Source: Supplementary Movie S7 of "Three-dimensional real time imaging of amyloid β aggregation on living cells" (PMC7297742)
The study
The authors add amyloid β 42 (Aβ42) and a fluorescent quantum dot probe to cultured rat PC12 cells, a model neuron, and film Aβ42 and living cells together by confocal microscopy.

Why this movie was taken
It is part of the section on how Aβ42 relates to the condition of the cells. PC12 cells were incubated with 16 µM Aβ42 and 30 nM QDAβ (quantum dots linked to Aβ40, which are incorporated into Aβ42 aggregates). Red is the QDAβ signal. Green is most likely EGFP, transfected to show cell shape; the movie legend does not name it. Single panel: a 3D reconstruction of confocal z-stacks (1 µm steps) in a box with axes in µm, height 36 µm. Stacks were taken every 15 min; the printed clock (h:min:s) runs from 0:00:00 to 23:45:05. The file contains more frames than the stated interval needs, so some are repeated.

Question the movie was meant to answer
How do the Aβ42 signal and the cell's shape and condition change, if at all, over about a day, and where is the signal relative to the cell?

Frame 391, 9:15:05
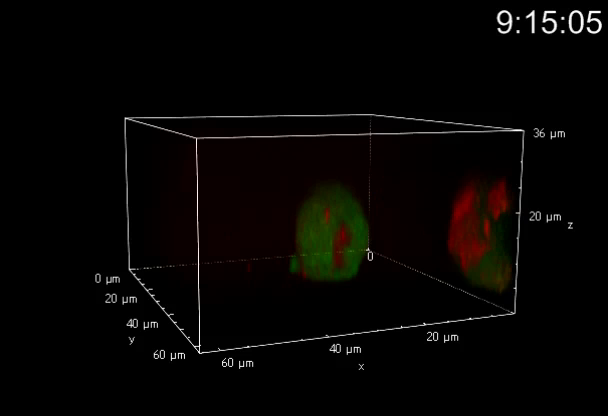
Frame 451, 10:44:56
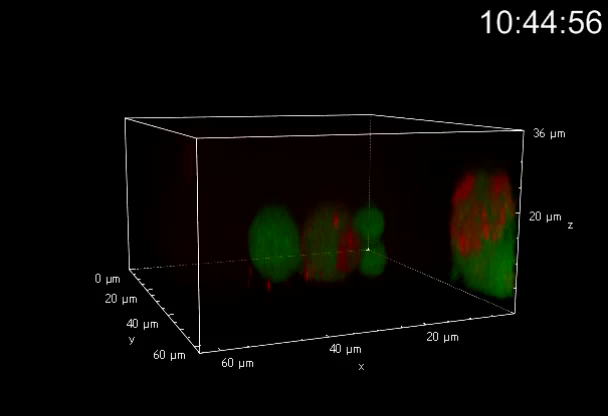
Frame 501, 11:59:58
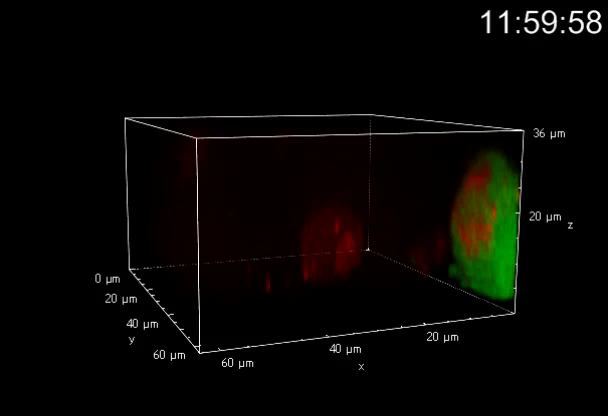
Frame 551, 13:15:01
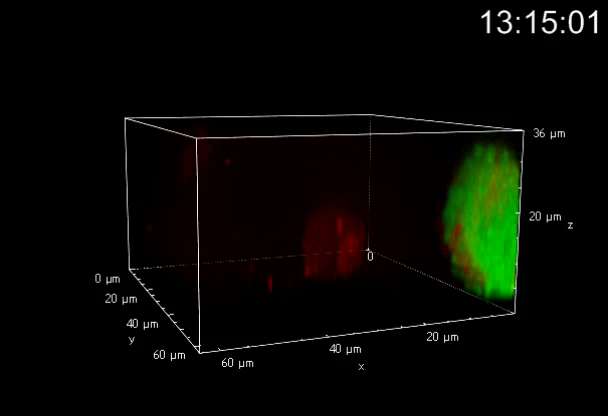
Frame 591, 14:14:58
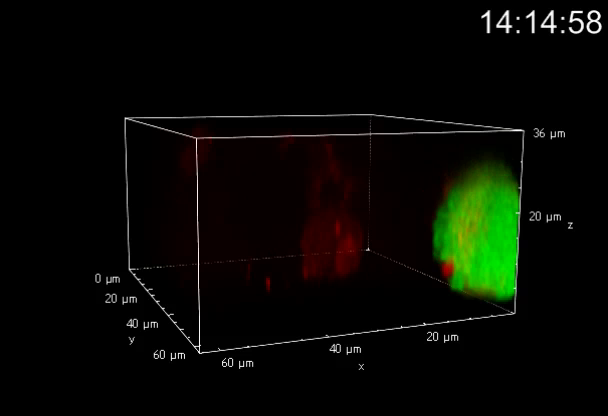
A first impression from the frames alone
The bright cell that blebs late may not be the dim, Aβ42-loaded cell seen at the start. Seen: the edge cell is dim and QDAβ-coated until about 8:15. Cell label then rises from the base and outer side, covers much of the QDAβ, and the labelled body grows from roughly half to nearly the full height of the volume by 12:45, while visible QDAβ area hardly changes. Established: swelling alone should dilute a cytoplasmic label, but here size and brightness rise together. Inference: a labelled neighbour may have crawled under, over or around the loaded cell, possibly engulfing or clearing a dying one. The dim label and diffuse QDAβ at 2:00-4:15 resemble the later corpses, so the first cell may already have been compromised. The claim that the more heavily loaded cell died later would then be unsafe. Rising expression in one cell remains possible.

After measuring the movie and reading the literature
The brightening edge cell is probably one cell
In the one film that shows it, a dim, amyloid-coated cell at the edge of the view becomes bright over about six hours, and three published overhead views show a single outline with one amyloid rim, so it is most simply one cell gaining green label, although a second cell hidden outside the view cannot be excluded.

The question is whether the bright cell that blebs and dies at about 18 h in Movie S7 is the dim, Aβ42-coated cell seen at the start. The tests that would settle it (raw sections, nuclear count, membrane dye, wider field) cannot be run on the published files. The evidence concerns one cell in one movie, and favours a single cell at about 0.85.

The brightening is real: a many-fold, unclipped, nearly linear climb between about 8 h and 14.5 h. The central cell shows no such climb in that period. Two other parts of the description fail. Visible QDAβ area is not steady; it doubles and then almost vanishes while total red barely changes, as expected if bright green hides red. Growth is about 1.35-fold in rendered height, with a steady footprint by eye in the overhead projections.

The strongest evidence is Fig. 6A. At 9:00, 10:29 and 11:59, three of three projections show one smooth outline, one continuous QDAβ rim and no inner boundary, with green rising inside. An engulfed cell would carry its coat inwards. Dim green already fills the outline beforehand. In all 23 tiles little covered by red, green reaches a quarter of its final level within about 45 min. All green is gone by 18:14, leaving one red body.

Several measurements go the other way. Half-maximum comes earlier on the outer, cut side, by up to two hours, even where red is scarce; an earlier test of mine that seemed to exclude this used hand-picked regions and is withdrawn. Thicker material rendered transparently could produce that pattern, but so could a cell arriving from outside. A steep edge appears low in the body at frames 529-549, and QDAβ patches cannot be followed from start to finish.

The early cell was not a corpse. It kept its green, lost its diffuse red again by about 6 h, and changed several times more per step than either of the two corpses. At 0:00 it was spread with processes.

The cause is untested. The cells were transiently transfected, and single transfected cells commonly gain GFP linearly at different rates (PMC5775383), so ordinary expression is the likeliest reading.

If it is one cell, the more heavily coated of two cells died about six hours later than the other. That is two cells, and I did not find the paper making a claim from it. The paper pictures the edge cell without comment; its membrane, nuclear and viability figures show other cells.

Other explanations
1. A bright labelled neighbour moves over or around, or engulfs, the loaded cell: about 0.10. For: outer side leads, late steep edge, imperfect patch tracking, part of the cell unseen. Against: single outline and external QDAβ rim in 3 of 3 projections to 11:59, near-simultaneous onset, one corpse.
2. The same cell shifting into the field or towards the viewer: about 0.1 as main cause. For: outer side leads. Against: footprint constant by eye from 9:00 to 11:59.
3. Rendering: certain to contribute (transparency exaggerates contrast and hides red). Not sufficient, since the flat projections also brighten.
4. Volume loss concentrating EGFP: unlikely during the rise; footprint steady, height not falling.
5. pH or brightness change of EGFP in a stressed cell: about 0.1, untested.
6. Cell already dead or leaky at 2:00-4:15: not supported.

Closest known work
Nearest opened: PMC5775383 (passages). Single CHO-S cells transiently transfected with GFP; most curves rise linearly (r2 > 0.9) at different slopes. Same: linear rise, cell-to-cell difference. Differs: cell type, no amyloid. Left as new: only that this one PC12 cell rises while coated with Aβ42 and before dying.
PMC7297742 (source, opened): pictures the cell, does not discuss it.
PMC8685982 (opened, passages): Aβ42-covered endothelial cells stop moving and die with shrinkage after 10-20 h; no label brightening in the passages read.
PMC6695441 and PMC5505699 (abstracts only): non-professional phagocytosis and entosis, the known forms that an engulfment would take; no amyloid in the abstracts.

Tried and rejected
Hand-picked regions for a 'no front' test: withdrawn after all-tile tests showed an outer-to-inner gradient. A simulated front from base to top was detected by the tile test (rho -0.996), and the real low-red tiles show no such vertical front; a sideways front is not ruled out. Fixed-threshold size: inflated by brightness. Column-profile height: failed, background passed the threshold in early frames. Unfiltered red matching: shifts hit the search limit; some still do after filtering. Clock check: time points every 10 frames, a few repeated. Gain control: central-cell green stays 134-225 from frame 249 to lysis at 499, but it rose from 91 to 266 in the first frames while changing shape, so summed rendered green can shift about 3-fold without gain or synthesis. S4 is near display saturation; S5 green rises 538 to 941 in 4 h, then is mostly 620-866, and 454 at the last sample. Searches for EGFP brightening in dying cells and for amyloid-linked engulfment gave no closer match.

